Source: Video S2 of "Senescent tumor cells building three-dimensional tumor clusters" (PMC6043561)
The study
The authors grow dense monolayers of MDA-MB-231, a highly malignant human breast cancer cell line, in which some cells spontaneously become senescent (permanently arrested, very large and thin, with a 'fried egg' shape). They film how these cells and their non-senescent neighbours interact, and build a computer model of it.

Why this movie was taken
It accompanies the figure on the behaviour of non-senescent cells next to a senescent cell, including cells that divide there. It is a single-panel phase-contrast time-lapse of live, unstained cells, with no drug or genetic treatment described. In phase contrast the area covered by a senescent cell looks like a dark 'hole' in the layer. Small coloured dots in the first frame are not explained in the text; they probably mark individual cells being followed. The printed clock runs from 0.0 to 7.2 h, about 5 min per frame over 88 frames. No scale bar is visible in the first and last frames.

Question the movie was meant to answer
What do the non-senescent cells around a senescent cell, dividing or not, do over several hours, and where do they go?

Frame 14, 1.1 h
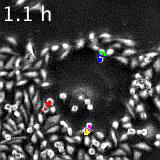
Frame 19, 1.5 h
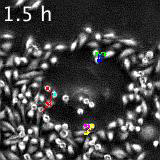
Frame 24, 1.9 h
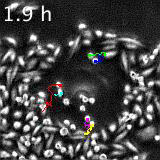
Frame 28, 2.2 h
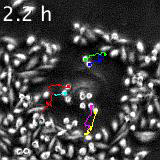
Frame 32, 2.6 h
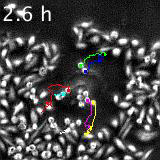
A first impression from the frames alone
Three pairs leave the border at nearly the same time, whatever the time since division. Seen: the tracks stay near the rim until about 1.6-1.9 h, then all three lengthen inward and clearly converge by 2.2-2.4 h. The upper sisters divided at about 0.2-0.3 h and waited well over an hour. The lower-left daughters divided by 1.5 h and left almost at once. The division of the lower pair is not seen. A second group leaves together at about 3.1 h. Inference: division may make a cell able to move, while something shared sets the departure time. This could be a contractile or flow episode in the senescent cell, a secreted pulse, or a disturbance of the whole culture. The earlier notes suggested a shared trigger only for the second group. Only three pairs were tracked, so coincidence is possible.

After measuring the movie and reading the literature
Daughter cells left the rim close together
In one movie of one giant senescent cancer cell, three of three marked pairs of neighbours on different sides set off for its centre within about 20-35 minutes of each other although they had divided at very different times; whether anything shared set that timing is untested, and chance is not excluded.

A shared trigger is not established. It would need more senescent cells, a count of every ready rim cell and a reporter in the host cell; none is available. The one rarity test I could run went against it: the core's change of direction near frame 20 is only the 12th largest of 72.

What is seen is narrower. When a cancer cell divides beside a giant senescent cell, its daughters tend to travel to the centre. I found no cut, jump or drift near the event. Reading marked cells frame by frame, 3 of 3 pairs marked from the start commit inward at frames 20-27, about 1.6-2.1 h, within 20-35 minutes. Their histories differ. The upper pair divided at 0.2 h and waited well over an hour. The lower pair was already two cells at time zero. The lower-left daughters, born at 1.5 h, left almost at once, and their rounded mother was already shifting. A fourth pair waited about 0.8 h and left at 3.0 h. A fixed delay after division is excluded for these pairs.

Four cells already near the core act as tracers of the host surface. They drifted down and apart for over an hour, then 4 of 4 stalled or turned at frames 15-24. They ride one surface, so this is one event, and its link to the departures is a correlation in time. Because the upper pair moved down while the core moved up, a single rigid shift does not explain the convergence.

Against a general signal, an untagged rounded pair lay at the lower-left rim from frames 17-20. One of its cells crept about 5 px inward during the bout, then paused; they left only with the second bout. Chance also remains: at least three of four independent departures fall within 4-8 frames in 5-38% of trials, and the authors chose the cells. Hole area and faint waves gave no usable evidence of contraction. Bulk motion did not change, which speaks against a culture-wide disturbance.

The source paper plots these tracks in Fig. 4a but gives no departure times, and it argues for a continuous attractant. Its Fig. S4 already shows a daughter waiting at the rim. Its panel times run about an hour ahead of the movie clock. Neither other movie can test repetition.

My judgement: variable waiting after division is real in these pairs; local release plus coincidence is the likelier account of the clustering; a host-cell window has a bit under one chance in five.

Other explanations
1. Coincidence in a chosen sample (with local release, about 68%). For: with onsets uniform over 35-55 frames, 3 of 3 within 4-8 frames has p=0.015-0.13 and at least 3 of 4 has p=0.05-0.38; the pattern was noticed afterwards, in cells the authors chose. Against: riders turn at about the same time.

2. Contractile or flow change in the senescent cell (about 17%). For: riders stop spreading and 4 of 4 turn. Against: core turn 12th of 72; holdout pair; no reporter; hole area showed no clear step; arc speed unstable.

3. Secreted pulse (about 3%). For: approach from several sides. Against: holdout pair; the paper saw no pulsatile movement or relay and argues for continuous release.

4. Whole-culture, focus or stage disturbance (about 3%). Against: no shift; bulk motion flat at 29-38 and only gradual sharpness loss.

5. Rigid carrying by the drifting core (about 3%). Against: approach from different directions; onsets persist in the moving-core frame.

6. Contact by neighbours pushing cells off the rim: not measured (about 6%).

Fixed delay after division: excluded for these pairs.

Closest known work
PMC6043561 (source; the only paper opened): same movie, same pairs, same inward runs and clustering. Left as new: the run-start times, the unequal lags after division, and the riders' turn, in one cell.
By search openings only, not opened: PMC5481797 and PMC4289068 (circular dorsal ruffles as travelling actin waves; a possible driver, no passenger cells); PMC9632905 (senescent tumour cells engulf neighbours; engulfment, not transport); PMC10104879 (mitotic cells loosen from matrix and hold neighbours; bears on waiting at the rim).
Seven searches showed no report of synchronised departures onto a senescent cell; the search covers titles and abstracts only.

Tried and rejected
Automatic colour tracking: stuck on old trails, replaced by hand-read positions. Hole area as a contraction test: noisy, 7400-9400 px, no clear step. Arc speed: unstable. Neighbour nucleus as drift reference: contaminated; image registration used. Cyan onset: not meaningful. Core-turn rarity: negative for frame 20; larger y-turns at frames 37-39 and 44-48 are confounded by cells arriving over the core, so I do not link them to the second bout. Right-rim and one holdout automatic tracks: merged or stuck, so no full count of ready rim cells was possible.

